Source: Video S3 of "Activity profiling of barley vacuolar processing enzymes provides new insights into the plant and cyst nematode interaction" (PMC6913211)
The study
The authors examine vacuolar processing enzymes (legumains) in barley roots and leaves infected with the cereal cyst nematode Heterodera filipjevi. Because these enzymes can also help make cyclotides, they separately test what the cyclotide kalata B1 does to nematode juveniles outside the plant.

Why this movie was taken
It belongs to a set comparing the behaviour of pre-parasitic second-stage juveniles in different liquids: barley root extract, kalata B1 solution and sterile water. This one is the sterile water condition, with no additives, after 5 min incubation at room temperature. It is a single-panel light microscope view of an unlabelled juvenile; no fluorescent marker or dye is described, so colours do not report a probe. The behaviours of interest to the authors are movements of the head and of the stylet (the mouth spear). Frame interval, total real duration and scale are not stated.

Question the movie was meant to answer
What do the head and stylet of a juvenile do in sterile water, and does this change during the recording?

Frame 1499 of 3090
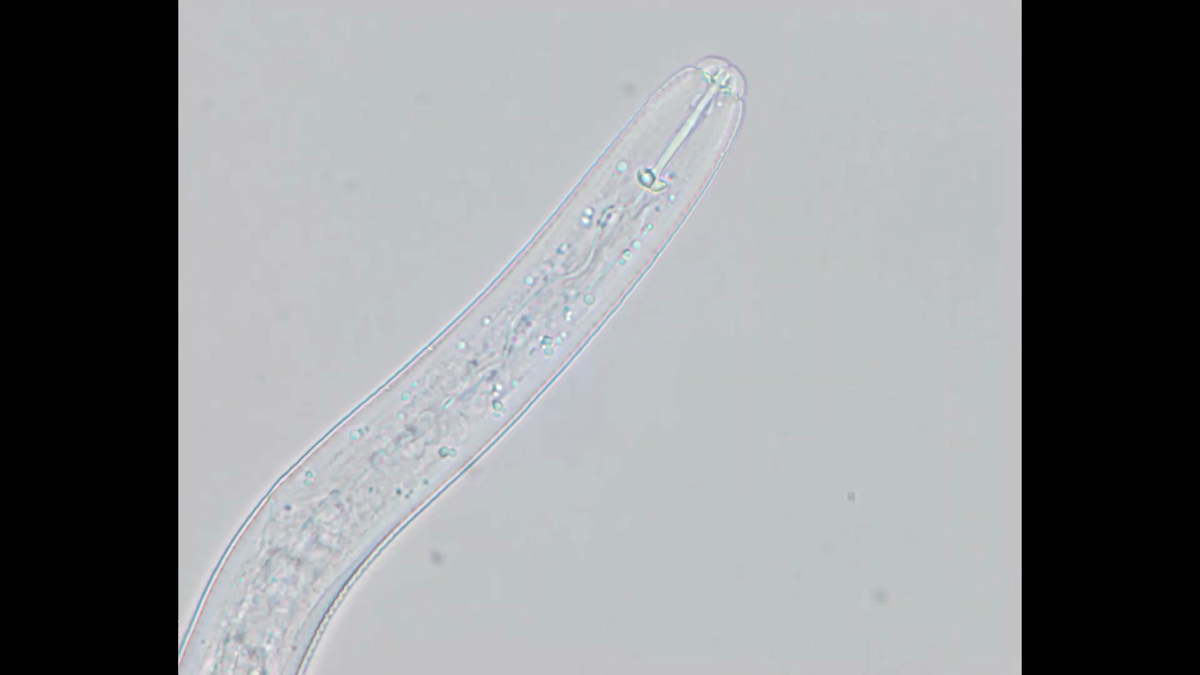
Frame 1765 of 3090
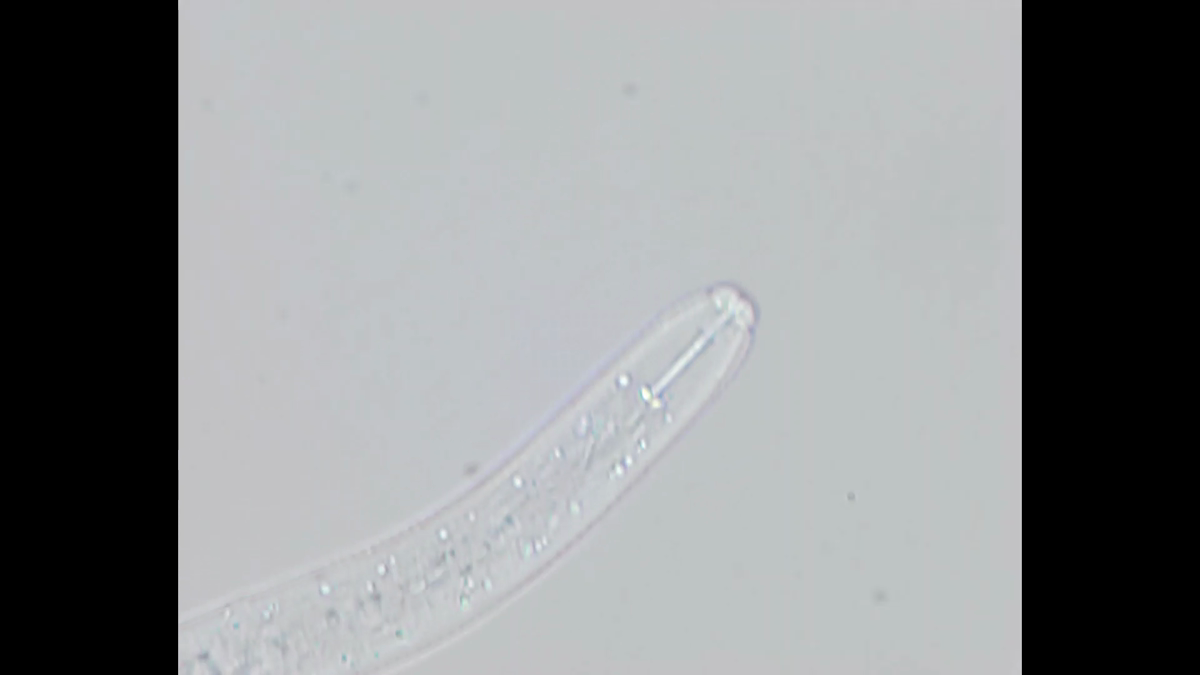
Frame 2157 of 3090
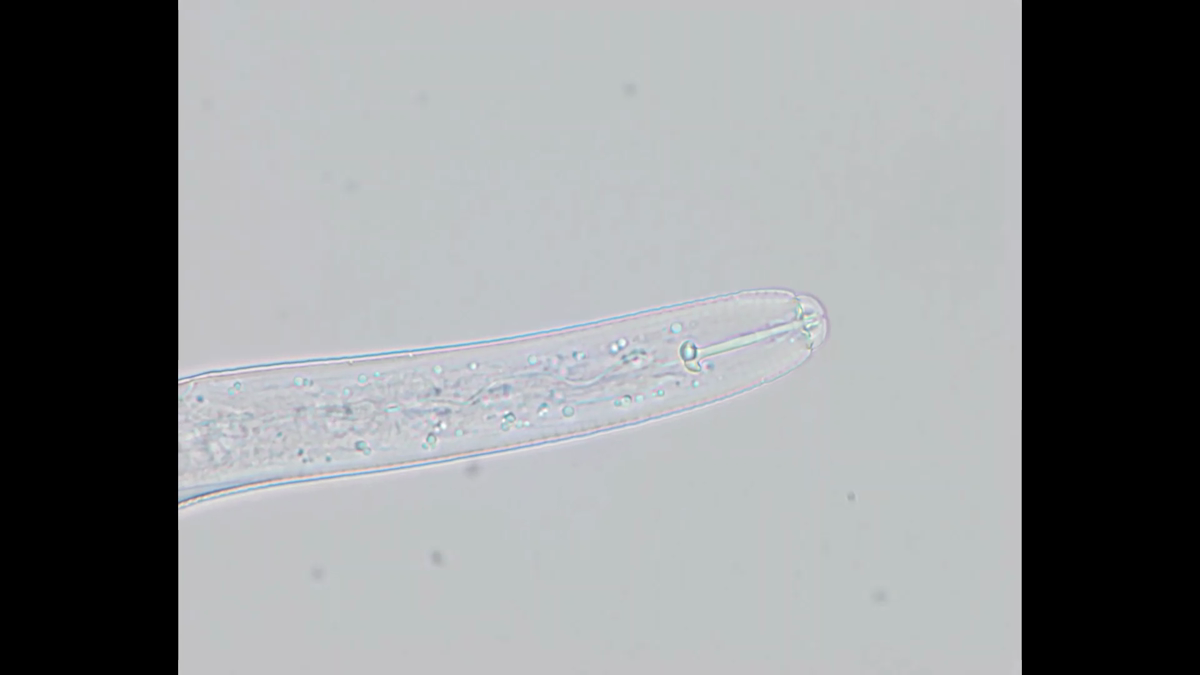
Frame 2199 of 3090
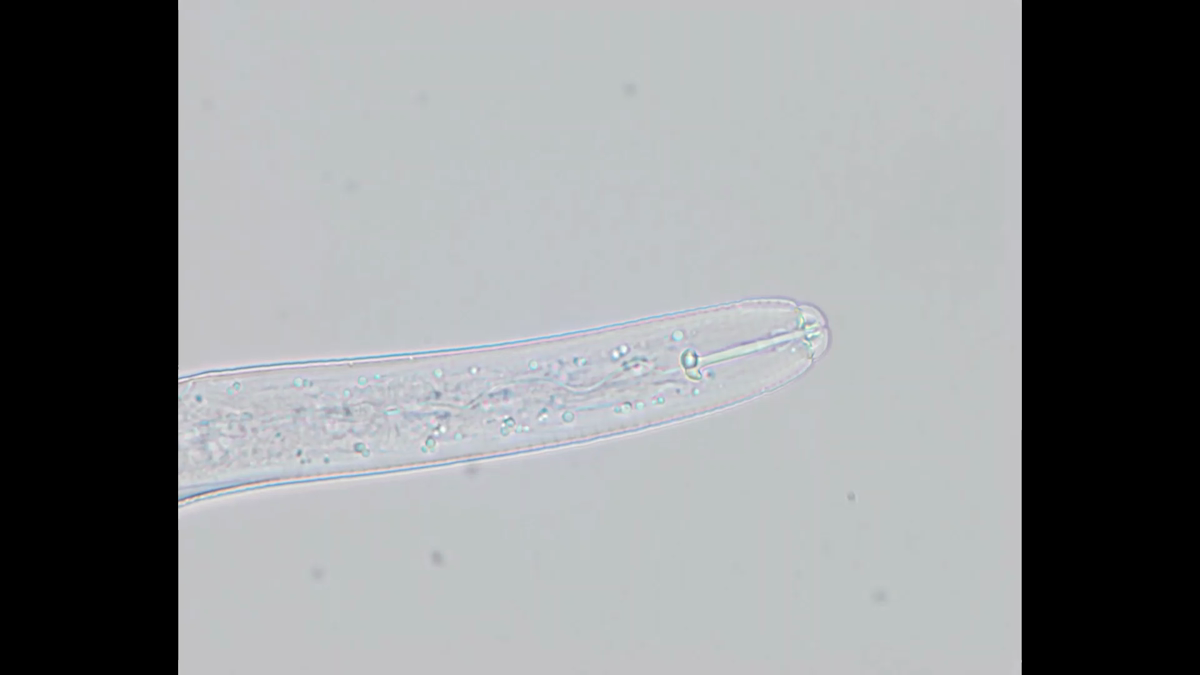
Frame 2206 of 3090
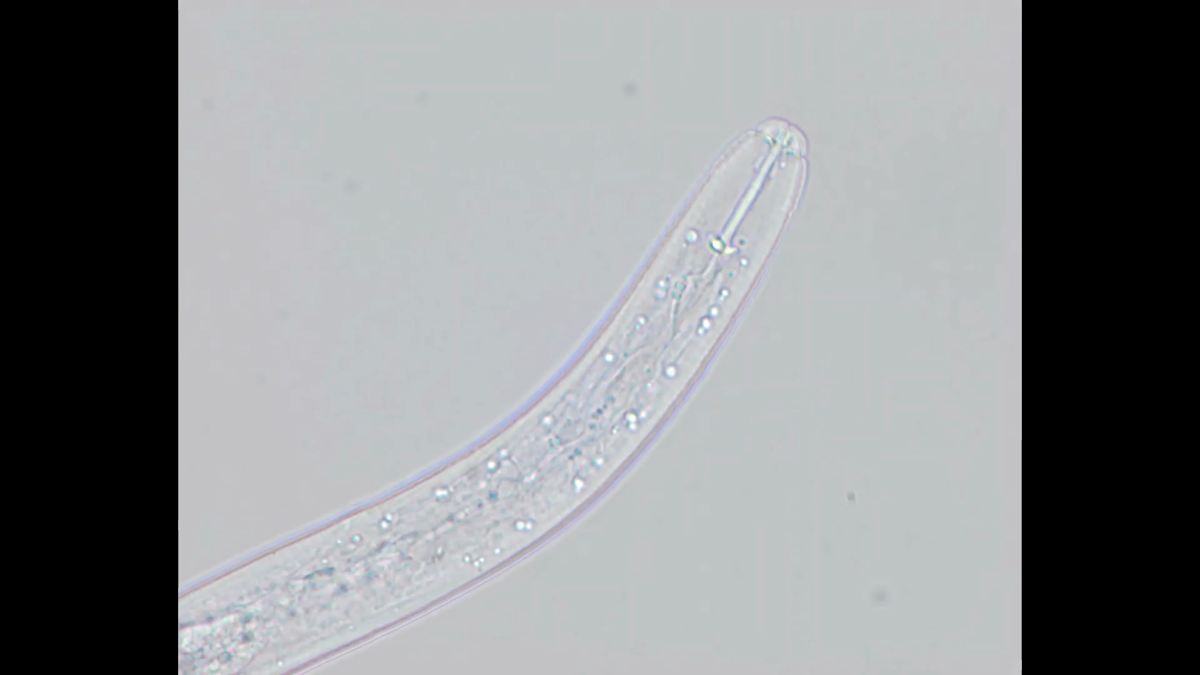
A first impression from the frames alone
The body may bend at two preferred sites: ventrally in the neck, dorsally near the pore. Seen: the pronounced ventral bends at 1765, 2206 and 2823-2911 belong to different bouts separated by probable recording breaks. By eye, each peaks about three stylet lengths behind the lips. The dorsal bends at 1235-1676 and 2906-3088 peak near or behind the presumed pore, about five stylet lengths back. The 2850-2911 fold stays in place while the region behind it moves. Known: nematode undulation normally sends both bend signs backward along the same body positions. Inference: in water this juvenile may use standing bends with a fixed dorsal/ventral bias, from regional muscle control or from a softer neck around the median bulb and nerve ring. Frame 1 is a possible exception, since its opposite bend peaks somewhat ahead of the pore's usual position, although the pore is not identified there.

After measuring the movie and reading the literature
Two fixed bending sites: not supported
In one plant-parasitic worm filmed in water, three ventral neck bends peaked near the same place, but one equally strong opposite (dorsal) bend also formed in the neck, and the supposed dorsal site farther back lies at the picture's edge, so two fixed, side-specific bending points are not supported.

Said first: the claim needs whole-body recordings of several juveniles with a time base. Here there is one animal, about 5.5 stylet lengths (SL) of body and no frame interval, so standing versus travelling bends and any cause remain untested.

The question was whether this Heterodera filipjevi juvenile in water bends at two preferred places: ventrally in the neck and dorsally near the excretory pore. I traced its midline and plotted curvature against distance behind the lips. Synthetic bends were recovered to within 0.22 SL on average.

The ventral half holds. In 3 of 3 bouts the pore-side bend peaks at 2.6-3.5 SL, near the median bulb by a related species' proportions (3.3 SL). Only one gap between bouts contains a jump cut. The fold in 2809-2905 keeps its centroid at 3.0-3.2 SL while the tip swings and the trunk moves, then drifts to about 2.5. These peaks depend on excluding the first 1.2 SL: otherwise 107 of 143 ventral frames peak near the lips, where tracing is unreliable.

The dorsal half is not established. In 80 of 158 strongly dorsal frames the maximum lies at the posterior end of the trace. The 41 interior maxima have a median of 5.15 SL; five that I checked lie within 0.6 SL of the end. The true peak may be off screen, but a site near 5 SL is not disproved.

Side-specificity is contradicted by one bout. In frames 1-37 a dorsal bend peaks locally at 3.2 SL, as strong as the strongest ventral fold. The duct and pore notch lie on its convex side, as in frames 61 and 1501, so the first reader's "possible exception" is real. Curvature at the trace edge is higher still in frames 1 and 25, so this is a local peak in a longer dorsal bend. The boundary between signs also moves, from 4.7 to 1.7 SL over 1237-1681 and from 5.5 to 3.5 over 2869-3085, with brief reversals. A travelling wave would look nearly as standing in this window.

The other movies help little. In kalata B1 a neck bend sits at 1.5-2.25, or about 1.8-2.7 in that worm's own, apparently shorter, stylet lengths; treatment differs and the side is unknown. The extract movie was not measurable.

The passages read in the paper report head and stylet movement only; Figures 5 and 6 give no bend analysis. Nearest known: head-generated, propagating curvature in C. elegans.

I conclude that three similar ventral neck bends are real, and probably ordinary (about 75%, inferred). The two-site, side-specific pattern is not supported. A neck hinge for both signs stays possible at about 12%.

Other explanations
(1) Neck hinge: bends of either sign peak near 3 SL because of local mechanics or muscle control at the median bulb. For: ventral 3 of 3 bouts at 2.6-3.5 and dorsal 1 of 1 at 3.2 SL; a related juvenile has the median bulb at 3.3 SL. Against: ventral minima also at 1.9-2.5 SL in 2929-3025 and at about 2.2 in 1237-1501; 3 SL is near mid-window; S2 differs, weakly. No stiffness or muscle test. About 12%.
(2) Two side-specific standing sites, as first proposed. For: the ventral bouts; 41 interior dorsal maxima with median 5.15 SL. Against: the dorsal neck bout; edge-limited dorsal peaks; moving boundary. About 6%.
(3) A normal slow wave, tailward or headward. For: boundary shifts of both directions. Against: straightening plus a posterior bend gives the same shift; no whole body or time base. A subtype of the best explanation, not separable.
(4) Restraint outside the field. For: visible length changes little in most takes while the head swings. Against: no contact is visible; untested. About 7%.
(5) Roll or tilt. The pore side is the same in frames 1, 61 and 1501, which argues against roll there; the head's dark/bright focus changes show tilt, so 2D curvature near the head is approximate.

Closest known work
Nearest opened: PMC3391229, C. elegans curvature generated in the head segment and propagated backwards with abrupt changes in amplitude, wavevector and phase. Same: front bends that change abruptly. Differs: whole-body crawling, other species.
PMC5780042 (opened): several rhythm generators; disturbing neck coupling lets head and tail oscillate at different frequencies. Same: regional independence is possible. Differs: manipulated C. elegans, no side-specific sites.
PMC8258376 (opened): Heterodera glycines J2 head-movement frequency, compared with water-treated J2s. Same: cyst-nematode head movement in liquid. Differs: counts only in the passages read.
PMC8015363 (opened): H. microulae J2 stylet 25.7, median bulb 85.6, excretory pore 114.4 um (3.3 and 4.4 SL); landmarks only.
PMC4277086 (not opened; abstract opening): C. elegans swimming wavelength in low-viscosity fluid exceeds the body.
Left as new: only a front-quarter curvature trace of one cyst-nematode juvenile. Searches returned no such map, but cover openly licensed titles and abstracts only.

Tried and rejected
Smoothing-spline curvature: misplaced synthetic bends at 1.5 and at 4-4.5 SL; replaced by local cubic fits. Unrestricted peak search: dominated by the two trace ends, so peaks were taken from 1.2 SL to 0.5 SL before the end, which itself favours mid-window values. Mode decomposition for standing versus travelling: no power in this window. S1 tracing: body defocused. Duplicate frames: none among the kept frames.

